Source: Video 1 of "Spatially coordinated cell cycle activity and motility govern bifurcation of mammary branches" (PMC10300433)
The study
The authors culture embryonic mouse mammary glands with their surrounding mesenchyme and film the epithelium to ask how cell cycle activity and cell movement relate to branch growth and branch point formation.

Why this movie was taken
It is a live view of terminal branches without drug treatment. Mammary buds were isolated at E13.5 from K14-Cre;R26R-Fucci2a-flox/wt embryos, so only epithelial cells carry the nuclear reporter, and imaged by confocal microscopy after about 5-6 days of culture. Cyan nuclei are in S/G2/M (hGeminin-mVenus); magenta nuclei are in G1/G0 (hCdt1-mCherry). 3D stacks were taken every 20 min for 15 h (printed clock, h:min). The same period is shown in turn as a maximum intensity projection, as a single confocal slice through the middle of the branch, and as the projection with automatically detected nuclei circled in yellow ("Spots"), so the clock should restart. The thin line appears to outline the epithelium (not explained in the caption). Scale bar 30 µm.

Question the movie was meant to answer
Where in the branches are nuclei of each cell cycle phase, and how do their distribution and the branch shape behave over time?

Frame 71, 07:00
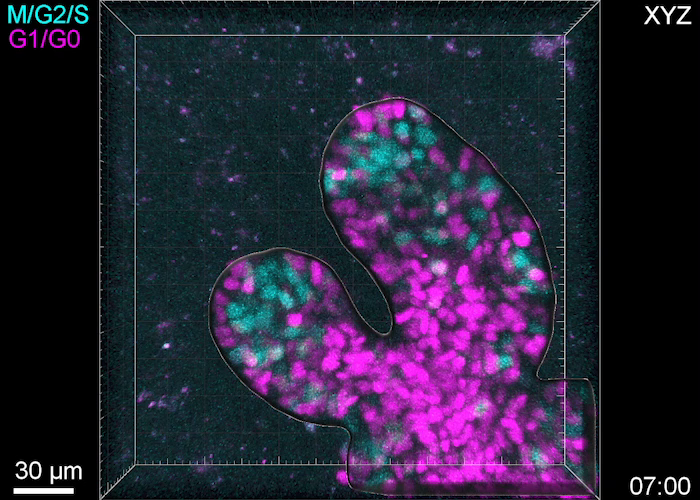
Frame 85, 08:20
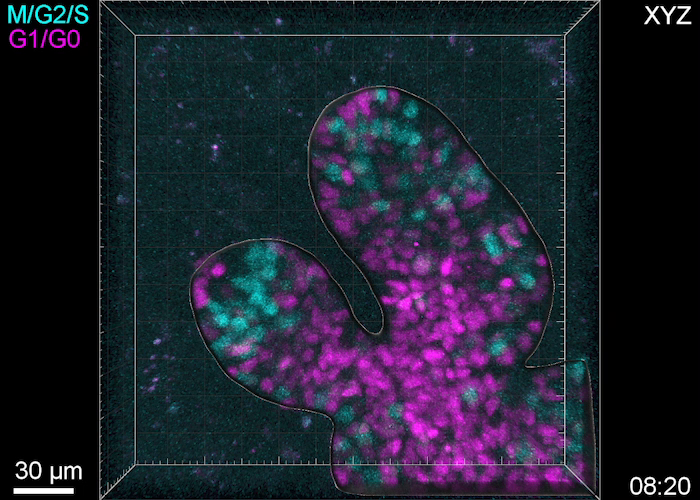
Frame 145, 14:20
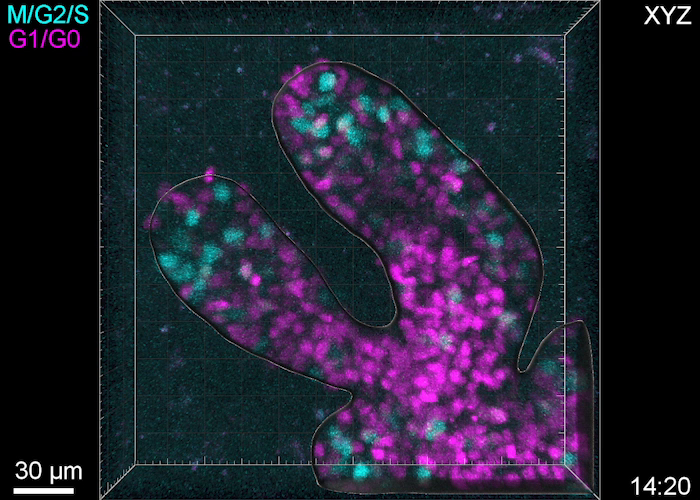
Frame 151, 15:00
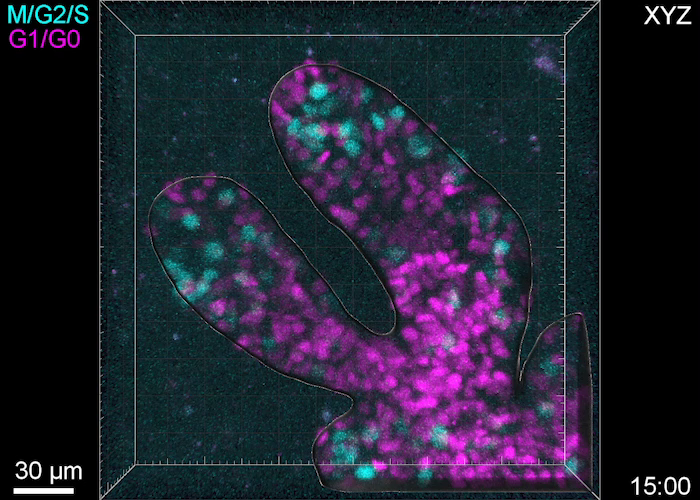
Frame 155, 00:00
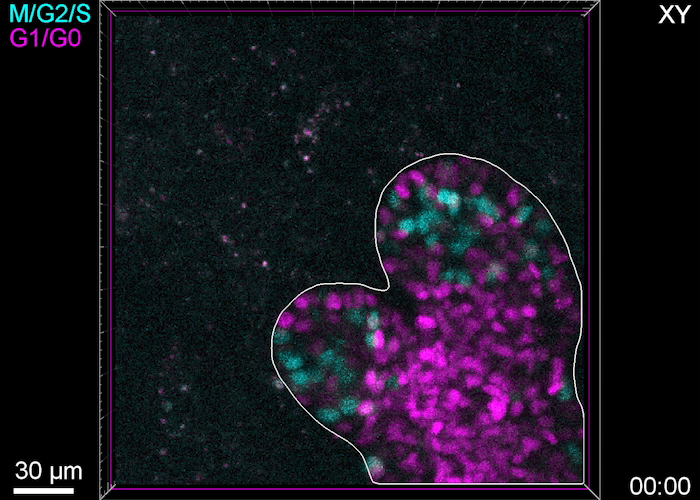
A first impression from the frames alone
A mostly G1/G0 neck lengthens and thins while its nuclei move tipward in a graded way. Seen: from about 08:20 the smaller branch gains most of its new length in Cdt1-positive neck tissue, which narrows from about 48 to 36-39 µm. Nuclei move tipward progressively more from stalk through neck to tip. The rear border of the Geminin-positive group advances about as far as the tip. Inference: simple deposition of cells by a dividing tip would leave neck nuclei in place and would not narrow the neck. Convergent extension or passive stretching behind a pulling tip fits better. The movie does not resolve neighbour exchange, and thickness in depth was not measured.

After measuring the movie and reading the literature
Branch neck stretches and thins behind advancing tip
In one branch of one cultured mouse mammary gland, neck cells nearer the tip moved further tipward than those behind them, and in the image plane the neck became about 40% longer and 25% narrower, as if drawn out; whether it also changed in depth, and whether cells swapped neighbours, could not be tested.

Three tests that the mechanism needs could not be run: neck thickness in depth, neighbour exchange, and perturbation. The claim kept here is therefore kinematic, planar, and rests on one branch.

The smaller branch has a cycling tip and a mostly G1/G0 neck. From 08:20 to 15:00 its base narrowed from 48.5 to 36.3 µm while the branch grew from 96 to 138 µm. Tissue followed by image flow moved about 3 µm in the stalk, 13-26 µm through the neck and about 40 µm in the tip. The neck deformed by about 1.4 along and 0.75 across, at planar area 1.05-1.11. All 12 flow settings agreed, and the stem strained far less. Separately linked nuclei gave the same signs, but transverse narrowing was significant only in the slice.

Corrections: thinning began before 08:20, and in the preceding five hours neck area grew by 20-30%. The tip half stretched too. The rear of the Geminin group lagged the tip. A new notch exaggerates the minimum width.

Sole deposition of cells by a dividing tip does not fit, since existing neck material moved and stretched and detected nuclei in it did not increase. The best account, inferred, is that faster cells ahead and slower cells behind draw out the tissue between. Nuclear texture in the neck became more axial, 1.19-1.34-fold against about 1.9 for affine stretching, but the stem's texture also drifted in the slice. Passive stretching and rearrangement therefore both stay open, as does active convergence.

Elsewhere the pattern is uneven. The parent duct of Video 2 converged clearly only between 06:40 and 12:00. Video 5 shows the velocity gradient early, but no significant narrowing. The larger branch in the same movie did not converge in its lower half. Video 6 was only viewed.

The source paper already reports the main kinematic part over nine branches: velocity falls, and lag grows, with distance from the tip. It shows continued elongation when divisions are blocked. Of its figures, I viewed 2, 5, 6, 7, 8, S2 and S5; none plots neck width over time or transverse strain, although Fig. 8E overlays outlines that include a neck. Narrowing with neighbour exchange is known in the kidney ureteric bud. What remains is modest: a transverse counterpart to a published gradient. Three-dimensional tracking with a membrane label would settle it.

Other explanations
1) Simple deposition by a dividing tip as sole cause: against, as neck material moved 13-26 µm and stretched, ring counts did not rise, and MMC branches elongate. <5%. Some contribution is likely, because the paper reports net tip-to-duct transfer, and the Geminin border lags the tip.
2) Narrowing only from the new notch beside the lower bud: it contributes to the 36 µm minimum, but width falls 10-30 µm away and neck material converges. About 10% as main cause.
3) Thickening in depth that offsets the thinning: not excluded, the refutation test named by the first reader could not be run. Near-constant planar area implies near-constant depth only if volume is constant. About 20%.
4) Focus, rotation or outline artefact: slice and MIP agree over 12 flow settings and the stem strains little. About 5%.
5) Passive cell stretching without exchange: nuclear texture does become more axial, so this stays open. About 45%.

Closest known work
PMC10300433 (source, opened): nearest. Same velocity gradient and lag, nine branches; no neck width or transverse strain in the figures viewed. PMC12710801 (kidney ureteric bud alpha-parvin preprint, opened in passages): nearest for narrowing; control trunks narrow about 50% while elongating over 22 h, with rosette-based neighbour exchange shown by membrane label. Differs in organ and single-layered tube with lumen. PMC4251826 (Drosophila renal tubule; abstract opening only): convergent extension from oriented intercalation. PMC7729023 (Drosophila trachea; abstract opening only): pulling tip, cell elongation and intercalation. Neumann 2018 and Pfannenstein and Macara 2023: known only as cited by the source, not opened. Left as new: the transverse convergence of neck material in a mammary branch, in one branch plus one duct.

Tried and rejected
First V5 dot detector found only 3-10 dots per frame; its strain estimates, including one transverse expansion, were discarded, and a second gave 22-106 dots. Neighbour exchange could not be scored from short tracks. Base width before about 03:20 is unusable. One failed outline was replaced by its neighbour. Geminin 10th percentile rejected, as isolated rear cells dominate it late. Against generality: the larger branch's lower half did not converge (1.16 x 0.99, area 1.15, slice; 1.15 x 0.98 MIP), although its upper half did (1.25 x 0.84, slice). The stem's texture trend in the slice (0.86-fold, p<0.001) shows that this test drifts without much stretch.

